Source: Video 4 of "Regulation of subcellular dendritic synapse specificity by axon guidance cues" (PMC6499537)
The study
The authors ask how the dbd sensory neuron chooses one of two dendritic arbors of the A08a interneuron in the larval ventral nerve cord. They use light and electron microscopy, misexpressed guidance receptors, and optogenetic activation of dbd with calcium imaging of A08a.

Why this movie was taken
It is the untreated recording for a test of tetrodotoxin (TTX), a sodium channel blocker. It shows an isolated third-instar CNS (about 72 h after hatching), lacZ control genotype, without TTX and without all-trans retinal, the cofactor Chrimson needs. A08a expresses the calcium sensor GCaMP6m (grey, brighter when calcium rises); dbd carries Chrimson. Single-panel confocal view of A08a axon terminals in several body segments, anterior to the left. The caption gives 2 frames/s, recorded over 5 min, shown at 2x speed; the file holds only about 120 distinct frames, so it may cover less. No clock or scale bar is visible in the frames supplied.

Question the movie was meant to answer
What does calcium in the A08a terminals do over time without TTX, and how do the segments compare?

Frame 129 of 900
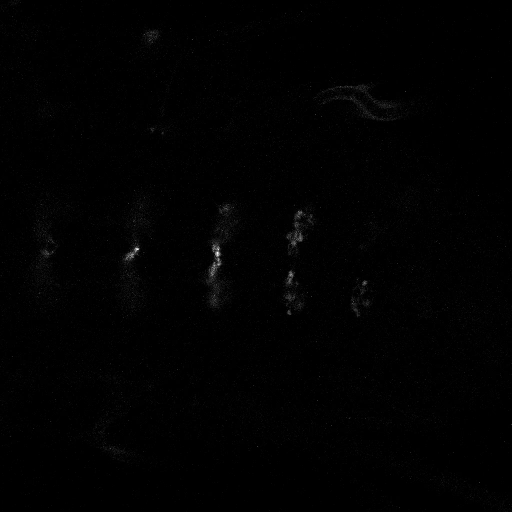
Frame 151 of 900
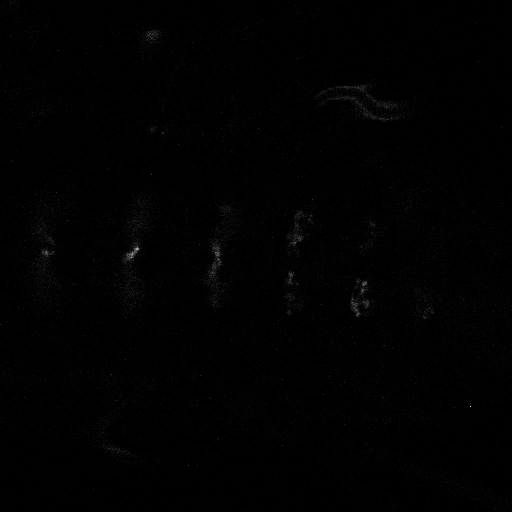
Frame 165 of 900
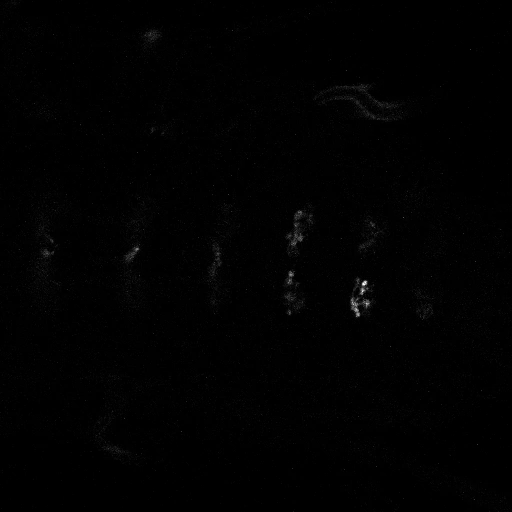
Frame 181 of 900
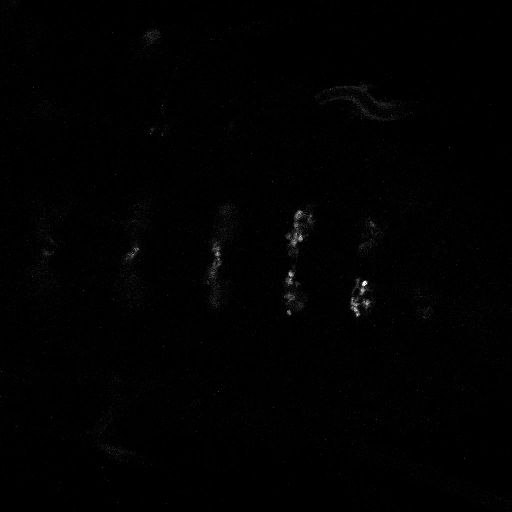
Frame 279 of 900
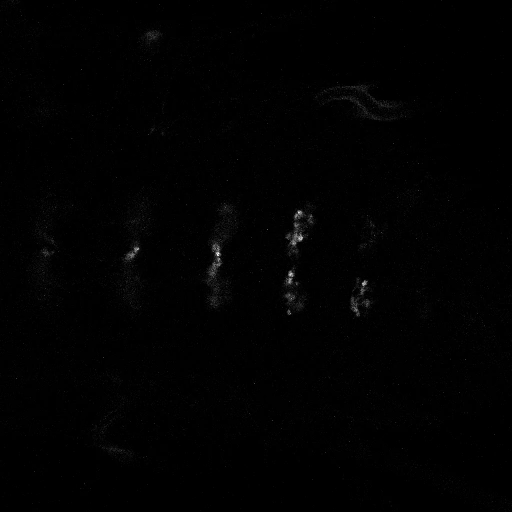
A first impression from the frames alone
A brief travelling pause in otherwise sustained A08a activity, narrowing as it moves forward. Seen: the terminals are lit for most of the recording, and between waves each segment has only a short low. The low starts at the back and moves forward. The notes put it at about 2.4 s in the fourth, 1.9 s in the third and 1.3 s in the second, nearly the same each time. The fifth is low for longer than the fourth, and the first barely dips. Recruitment therefore seems to travel faster than shutdown and to gain on it (frames 151-181, 339-383, 571-612, 773-816). Inference: the repeated event may be better described as a forward-moving silent window than as a burst. If A08a-type neurons are inhibitory premotor cells, as other work suggests, this could be a brief moving release of motor neurons from inhibition. The narrowing would need separate mechanisms for the on and off fronts.

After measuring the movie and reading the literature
A moving pause in larval nerve cord neurons
In one isolated fly larva nerve cord, the output terminals of the A08a neurons dipped for one to three seconds in sequence from back to front at each of four wave changeovers, and from the fourth to the second visible segment the dip got shorter because recovery travelled about twice as fast as shutdown.

What cannot be settled comes first: only one untreated preparation is available, with four complete changeovers, and no motor neurons were imaged. Cause and meaning are untested.

A08a neurons repeat in each segment of the larval nerve cord and belong to the crawling circuit. The movie asks what their terminals do when the isolated cord generates its own rhythm. It holds 120 distinct frames. At every changeover each set of terminals falls and then rises, and the sequence runs from back to front. At half depth the low lasts 2.48±0.21 s in the fourth visible segment, 1.95±0.05 s in the third and 1.33±0.06 s in the second, close to the first reader's numbers. This order holds in 4/4 events at quarter and half depth and from fall onset to start of recovery, but in 3/4 at three-quarter depth and in most decay-corrected versions, where the fourth event no longer separates fourth from third. Third longer than second holds 4/4 throughout. From fourth to second segment shutdown takes 1.7-2.4 s, recovery 0.9 s.

Other results go against the claim as worded. Narrowing stops at the second segment: the first is rarely shorter, and it dips by 35-43% rather than barely. The fifth is a decaying burst, not a plateau. Sensor decay inflates the gradient, although a constant pause in a model does not create it. TTX removes the events; the stimulation movies cannot test repetition.

The source paper plots the pause without discussing it. The untreated trace in Fig 7A matches the third segment at r=0.98, digitised by eye, with about 0.445 s per frame, so all times may be 11% shorter. Segments are not compared there; Figs 5 and 6 show stimulation only.

A08a is published as GVLI. Itakura and colleagues found that it is activated after motor neurons, that its activity moves forward faster than theirs, and that the lag shrinks anteriorly. If the pause begins with the motor wave and ends with this late activation, narrowing follows. That is inference, and the missing narrowing at the first segment speaks against its simplest form. A02d, A02l and A31x inputs could produce the shut-off. Whether motor neurons are released is open, since papers differ on A08a-to-motor-neuron contacts and A08a also targets inhibitory premotor cells.

Verdict: a real travelling pause in this preparation, partly visible in a published panel and probably the other face of a published timing gradient. New are the off front and the two front speeds. Paired imaging with motor neurons at 10 Hz or faster in several animals would test it.

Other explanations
1. Sensor decay makes the whole gradient (about 10%). For: fastest decay constants 1.3-1.5 s in S3/S4 are close to the dip length; correction shrinks the gradient and turns 4/4 into 3/4 in most versions. Against: a model with constant pause and equal kernel shows no width change except for very short pauses; S3>S2 survives 4/4.
2. The old wave simply runs out and an independent new wave follows (about 30%). For: S5 often decays long before the next rise and its gap varies (2.8-5.5 s). Against: in S4-S2 fall and rise stay locked although intervals vary from about 24 to 32 frames.
3. Out-of-focus haze or focus (under 5% for S4-S2): bright and hazy pixels agree. It does limit S1.
4. Drift, splicing, bleaching, saturation (under 3%): checks.
5. Moving release of motor neurons from inhibition: untested, and not a rival for the pattern but for its meaning. Fushiki 2016 saw no A08a-motor neuron synapses and reports output onto putatively GABAergic A31d/A31x; Hiramoto 2021 reports direct motor neuron contacts but mostly premotor targets.

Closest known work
Nearest: PMC4559423 (Itakura 2015), opened in part, figures not viewable. Same neurons (R26F05, GVLI), same kind of preparation; A7-to-A1 activation, late relative to motor neurons, lag smaller anteriorly. It times activity peaks; in the parts read it does not measure the low or its leading front, though its Fig 1E-F and 6C traces may display lows. Left as new: the off front, the pause length per segment and the two front speeds.
PMC4829418 (Fushiki 2016), opened in part: A08a is a GVLI; A02d to A08a, A08a to A31d/A31x; no A08a pause in passages read.
PMC8134441 (Hiramoto 2021), opened in part: GVLI in fictive backward waves; Canon and A02l inputs.
PMC9728994, opened in part: A08a inputs; behavioural function undetermined.
PMC4637366 (Pulver 2015), opened in part: fictive wave timing, overlapping waves, forward delay 1.6±0.4 s/segment, 0.4±0.2 without brain; not A08a.
PMC6994239, opened: nothing relevant found on A08a. PMC10409504: seen in search only.

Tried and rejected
Tried: separate and common thresholds at several depths; onset-based measure; decay correction with tau 0.8, 1.5 and 2.0 s; pixel-brightness sets and sub-ROIs; constant-pause model; TTX movie as negative control; Videos 2-3 for repetition (not informative). Rejected: narrowing as far as S1; S5 as a reliable point; half-width as true silent time; an order of 4/4 in every version, which I claimed before; release of motor neurons as anything tested here.

